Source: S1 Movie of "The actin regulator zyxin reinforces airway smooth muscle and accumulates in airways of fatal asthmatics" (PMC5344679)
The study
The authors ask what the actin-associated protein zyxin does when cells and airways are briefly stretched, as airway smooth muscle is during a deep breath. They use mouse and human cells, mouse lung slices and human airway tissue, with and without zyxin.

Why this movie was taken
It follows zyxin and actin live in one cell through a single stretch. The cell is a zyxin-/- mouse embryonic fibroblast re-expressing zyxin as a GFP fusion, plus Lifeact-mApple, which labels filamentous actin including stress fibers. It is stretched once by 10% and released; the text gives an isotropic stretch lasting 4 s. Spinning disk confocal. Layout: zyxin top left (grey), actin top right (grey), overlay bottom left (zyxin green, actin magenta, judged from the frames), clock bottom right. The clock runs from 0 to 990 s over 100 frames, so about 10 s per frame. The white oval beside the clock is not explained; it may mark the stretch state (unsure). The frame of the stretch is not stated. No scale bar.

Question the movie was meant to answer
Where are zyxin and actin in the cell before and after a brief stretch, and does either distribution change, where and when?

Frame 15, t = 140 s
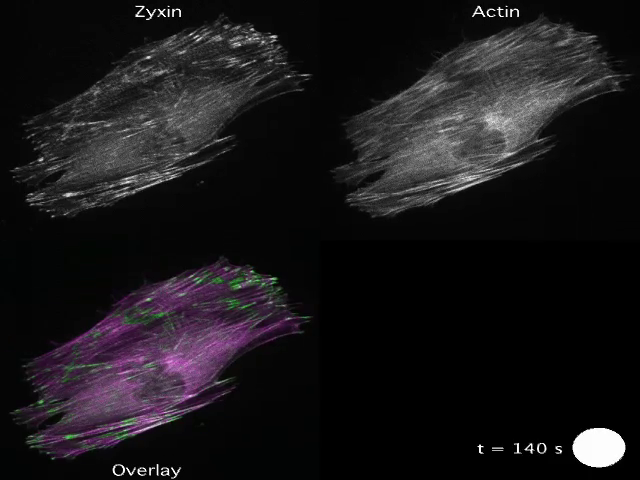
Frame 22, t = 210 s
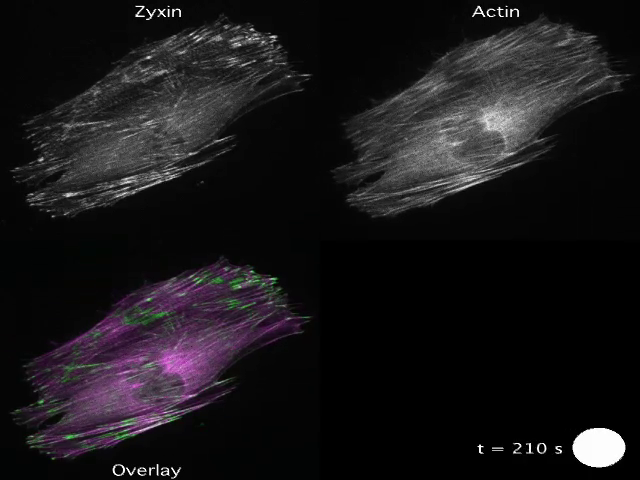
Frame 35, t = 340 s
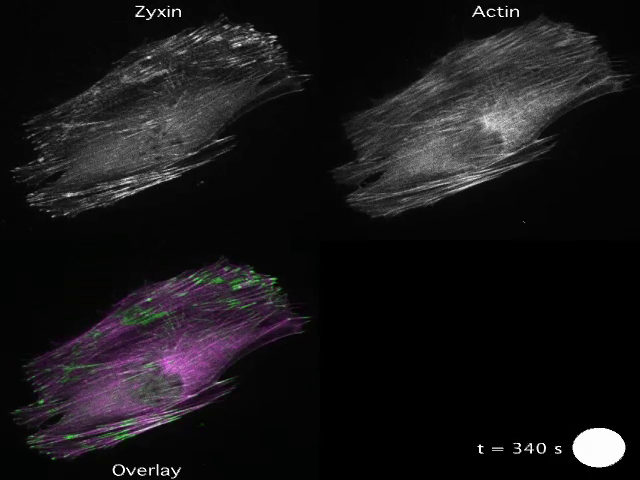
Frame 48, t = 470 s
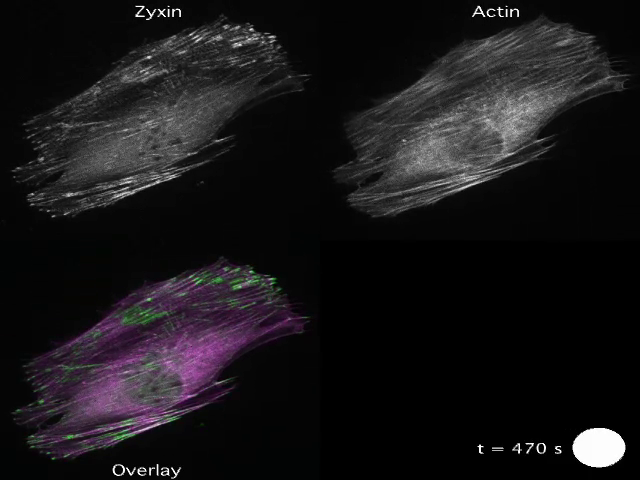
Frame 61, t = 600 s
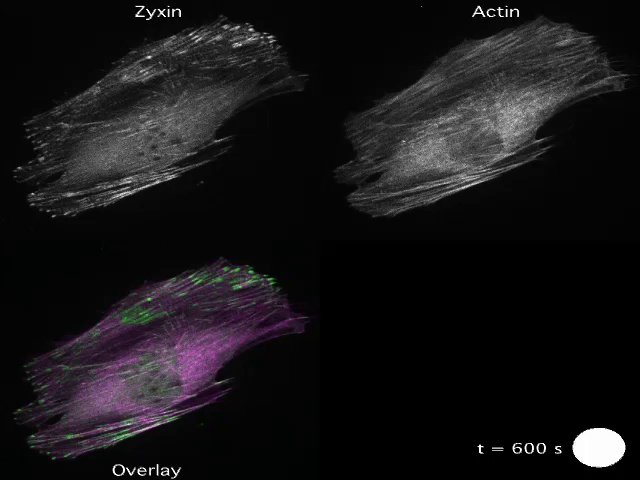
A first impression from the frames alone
Zyxin enters the nucleus over minutes after the stretch and stays there after the fibers have released most of theirs. Frames: the nucleus is darker than cytoplasm in zyxin until frame 8, brightens from about frame 10, matches the cytoplasm by about frames 19-35, and stays so to frame 100 around sharp, nucleolus-like dark spots. Lifeact keeps the nucleus dark. The course differs from zyxin on strained fibers, which arrives faster and later falls. Known: zyxin carries a nuclear export signal and can enter nuclei after cyclic stretch. Inference: one brief stretch may be enough to shift import/export balance, or may make the envelope leaky. Retention after release from fibers suggests a second, longer-lived memory of the stretch. An upward focus shift could contribute.

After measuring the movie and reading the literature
Zyxin fills the nucleus after one stretch
In the one mouse fibroblast filmed, the adhesion protein zyxin, at first dimmer in the nucleus than around it, filled the nucleus within about five minutes of a single stretch and was still there after most of it had left the strained actin fibers; whether the stretch caused this is untested.

What cannot be tested comes first. This is 1 of 1 cell after 1 stretch, with 50 s of baseline, no unstretched cell, no z-stack and no envelope-leak marker. The second movie is a crop of the same cell without its nucleus. Cause and mechanism are therefore inference.

What is seen: zyxin, normally kept out of the nucleus by export signals, fills it. Nuclear zyxin rises by half (42.7 to 64.1, baseline sd 0.34) while Lifeact in the same pixels goes from 72.6 to 68.8. The ratio to cytoplasm goes from 0.60 to about 1.0 between frames 8 and 35, with a fitted time constant of 71 s. It rises against 6 of 6 reference boxes and in 6 of 6 parts of the nucleus. Strained fibers gain zyxin sooner, half by 90 s against 170 s, and lose about two thirds of the gain by the end, while nuclear intensity holds; that fiber zone was chosen by its gain.

Several measurements narrow the claim. The end level depends on the reference, from 0.87 to 1.44 at the peak, so equality with cytoplasm is not established. Part of the ratio change is cytoplasm dimming. Contrast partly returns late: 1.02 to 0.83 across the nuclear edge. Against one box of six Lifeact rises too, and nucleolus-like spots deepen in both channels, so some axial or shape change is likely.

Focus is the serious artefact, because the stage was refocused after the stretch and the nuclear outline changed. A mixing model in which out-of-focus cytoplasm explains zyxin predicts a Lifeact ratio of 0.96; 0.65-0.67 is seen. Fiber sharpness is also flat. Focus alone does not explain it.

Why zyxin enters is undecided. It lacks a canonical import signal, so fast entry could mean a breached envelope, but no breach or front is resolved. A regulated shift is equally likely. Pore dilation alone fits poorly, since passive entry loses force sensitivity above about 40 kDa. A perinuclear actin patch like a calcium-triggered reset starts after entry has begun.

The paper's text and Fig 1 follow fibers only; Figs 2 and 4 show other experiments. The nearest work I opened is a review saying zyxin reaches endothelial nuclei within minutes of cyclic stretch. What remains new is one brief stretch, a fibroblast, and a nuclear pool that outlasts the fiber pool, in one cell. A "second memory of the stretch" goes beyond the data. Decisive tests: unstretched imaged cells, z-stacks, and a leak reporter with CRM1 blocked.

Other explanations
(1) Regulated import/export shift, about 40%, untested. For: zyxin accumulates in nuclei when CRM1 is blocked; a review reports entry into endothelial nuclei within minutes of cyclic stretch by a DAG/TRPC3-dependent, phosphorylation-linked route. Against: no enrichment clearly above cytoplasm. (2) Pore dilation alone, about 5%. For: force raises pore permeability. Against: passive diffusion loses force sensitivity above about 40 kDa and force lowered N/C of an export-signal reporter. (3) Focus or height change as main cause, about 7%. For: refocus at frames 7-8 changed the nuclear outline, spots deepen in both channels, Lifeact rises against one of six reference boxes. Against: mixing model, edge contrast and sharpness. A contribution to size is likely. (4) Light damage or a trend unrelated to stretch: a cause of real entry, so it overlaps the mechanisms above; about 30% that stretch is not the cause. Baseline is flat but only 50 s. (5) Calcium pulse upstream: a perinuclear Lifeact patch rises 121 to 172 between frames 13 and 25 and is 119 at frame 50, like calcium-mediated actin reset. It starts after the nuclear rise, so the patch is not the trigger; calcium itself was not imaged.

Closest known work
Nearest opened: PMC8640458 (passages), a review: zyxin moves from adhesions to nuclei within minutes of cyclic stretch in human and mouse endothelial cells, and acts in the nucleus in other stretched cells. Same protein, direction and rough time scale. Left as new: one brief stretch rather than cyclic, a fibroblast, live kinetics in one cell, and the comparison with the fiber-bound pool. Others opened in passages: PMC7442833 (export signals, no canonical NLS, proteolysis route); PMC7614780 (force changes transport, with size limits); PMC13735543 (pores stay dilated about 30 min after stress, aiding importin cargo but not passive entry); PMC5140269 (calcium-mediated actin reset); PMC3749209 (zyxin at strain sites, nucleus only in references); PMC6023913 (zyxin live under sustained stretch, to stress fibers). PMC12583611 (abstract only): nuclear rupture triggers nuclear actin. Not opened: Cattaruzza 2004, Wojtowicz 2010, Suresh Babu 2012, Ghosh 2015, which could contain closer kinetics.

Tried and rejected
Rejected: focus shift as sole cause (mixing model predicts Lifeact 0.96, seen 0.65-0.67); global brightening; drift, at most 1.3 px; entry front from the actin patch; actin patch as trigger, since it starts at frame 14 after zyxin had begun to rise. Withdrawn from my own first version: that filling stops at equality (0.87-1.44 by reference box) and that the late ratio fall is only a cytoplasm effect of no interest; exclusion partly returns by contrast. Could not be done: replication (S2 lacks the nucleus), unstretched control, z, leak marker. Automatic spot detection found many minima outside the nucleus, so only four inside it were used.

